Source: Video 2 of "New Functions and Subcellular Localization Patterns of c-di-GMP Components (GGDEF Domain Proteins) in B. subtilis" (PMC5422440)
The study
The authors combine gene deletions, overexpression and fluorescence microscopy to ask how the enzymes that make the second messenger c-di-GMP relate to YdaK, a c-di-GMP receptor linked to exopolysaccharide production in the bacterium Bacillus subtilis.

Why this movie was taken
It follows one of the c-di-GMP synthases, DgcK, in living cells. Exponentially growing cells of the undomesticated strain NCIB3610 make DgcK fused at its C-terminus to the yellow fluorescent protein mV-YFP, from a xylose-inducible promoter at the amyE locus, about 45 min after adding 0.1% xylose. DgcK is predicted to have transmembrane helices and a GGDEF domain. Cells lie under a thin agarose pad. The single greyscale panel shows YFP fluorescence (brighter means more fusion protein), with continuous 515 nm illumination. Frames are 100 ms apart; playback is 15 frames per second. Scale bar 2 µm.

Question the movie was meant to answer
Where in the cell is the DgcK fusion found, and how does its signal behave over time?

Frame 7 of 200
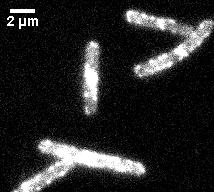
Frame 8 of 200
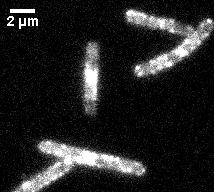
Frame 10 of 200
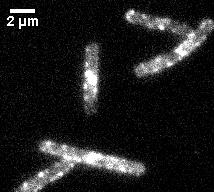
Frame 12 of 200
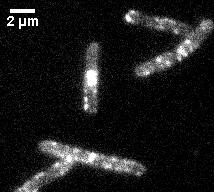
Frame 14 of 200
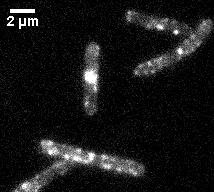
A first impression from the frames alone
Two DgcK-mV-YFP foci stay at mid-cell throughout, spaced partly along the rod rather than straight across it. The central accumulation appears as the cell leaves saturation and is still there at the end, when nearly all other sites in this cell have come and gone. It often resolves into two foci about 0.6 µm apart on an oblique line. A flat septum or ring seen edge-on would place its foci straight across the rod, so this is either a tilted or immature division structure or two neighbouring membrane clusters held by a partner. YdaK is a candidate partner, but nothing in the movie marks it. The averaged view in the summary shows no cross-line here, unlike the lower rod.

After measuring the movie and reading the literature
Two fixed, slanted enzyme spots at mid-cell
In one bacterium (1 of 4 mid-cell or division sites measured in the only movie of this enzyme), a c-di-GMP-making membrane enzyme stays for about 19 seconds in two neighbouring spots at the cell's middle, slanted along the cell; the authors' Figure 4A already shows this same cell, and why the spots are slanted is untested.

One cell, one movie, and no marker for membrane, FtsZ, DNA or YdaK: the cause of what follows is untested.

DgcK is a membrane enzyme that makes c-di-GMP. In the isolated rod of Video 2, once bleaching brings the centre out of saturation, its signal settles into two spots at the exact middle of the cell. They are real and do not wander. They lie 0.58 µm apart, 0.52 µm of it along the rod, about 27° from the long axis, and blocks of four frames repeat the positions to within 0.05-0.07 µm. Mid-cell is bright in 188 of 188 frames and drift is at most 0.4 px. Two spots describe the averaged image about four times better than one elongated spot, and the dip persists in late frames without clipping.

This is 1 of 4 mid-cell or division sites measured. The other three are bars across the cell. The contrast is less clean than the first reader thought: those bars lean somewhat, with long axes at 63°, 72° and, for a faint one, 44° to the cell axis, and a two-spot fit can return a slanted pair at two of them. What sets the isolated cell apart is two equal, well separated spots, not the angle alone.

A tilted wall-to-wall bar fits over four times worse than two spots, so a tilted septum is unlikely. I favour two neighbouring stationary patches, probably in the membrane above or below focus, at a site with no septum yet. Patches on either side of a very young septum, or overproduced protein between nucleoids, remain open.

The source paper shows this cell. Figure 4A, right column, has the same slanted pair, and its kymograph matches mine when mirrored, including a late polar spot near frame 178. The bright-field panel has no visible septum. The text calls septal foci predominantly static but mentions neither two foci nor a slant. Figure 3C has another pair along the axis at a constriction; Figure 5 is DgcP only.

YdaK as the holding partner is not shown. The paper found co-localization in 30% of signals. The 2020 single-molecule study found fewer static DgcK molecules without YdaK (57% against 70%) but no marked change in where they gather, which speaks against YdaK choosing this place. In Video 1, YdaK's clear mid-cell pair lies straight across the cell (89°). Broad nascent Z-rings are known and offer an untested template.

What remains new is a spacing and an angle in one published cell, so the score is low.

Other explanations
1) Clusters on either side of a new flat septum (about 15%). For: Fig 3C arrows a pair spaced along the axis at a constriction. Against: no septum in bright field, no cross-bar between the foci. Needs a membrane dye; not available.
2) Overproduced protein gathered in the nucleoid-free gap (about 12%). For: induced expression, brightest site in the movie, foci off the side walls. Against: fusion is functional; three other sites under the same induction form bars. Needs a DNA stain.
3) Helical or broad nascent division ring that DgcK follows, as a distinct case (about 8%). Needs FtsZ.
4) Complete tilted ring or septum seen edge-on (about 5%). Test run: a wall-to-wall tilted bar fits over four times worse than two spots (40,021 vs 9,281). A hollow ring was not fitted; its bright edges should lie at the walls, where the foci are not. Slants at neighbouring bars keep it from zero.
5) Drift, noise or saturation: excluded by stable positions, drift of at most 0.4 px and unsaturated late frames.
6) Wandering spots averaged together: excluded by occupancy of 0.86-0.89.

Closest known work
Nearest: PMC5422440 (source; opened): the same cell, static mid-cell DgcK, slanted pair visible in Fig 4A; only the slant's measurement and mention are missing. PMC7064775 (mBio 2020; opened by keyword): DgcK molecules 70% static in wild type, 57% without ydaK; poles and septum preferred; cluster pattern not markedly changed without YdaK. Same static septal preference; differs in giving population heat maps, no paired foci or angles. It speaks against YdaK choosing this position. PMC8079713 (opened by keyword): FtsZ is axially wide and sparse at mid-cell before condensing; possible template, different protein. What is left as new: a spacing (0.58 µm) and angle (about 27°) in one published cell, without a cause.

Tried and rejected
Single elongated spot, free bar and wall-to-wall bar (all worse). Drift. Wandering spots. Linked blinking: r = -0.04 between foci, autocorrelation 0.41 and 0.25 at one frame, near zero by five; no evidence of slow exchange, none excluded. Two-spot angle as a stand-alone criterion: rejected, because it also returns slants at the upper-right and upper-left sites. Moment angles of 46-48° at those two sites are affected by uneven walls; they went against 'straight across' and are reported, not counted. Automatic spot width (median 1.76 px) includes noise hits and is not a clean PSF. The Video 1 occupancy list is dominated by image edges.

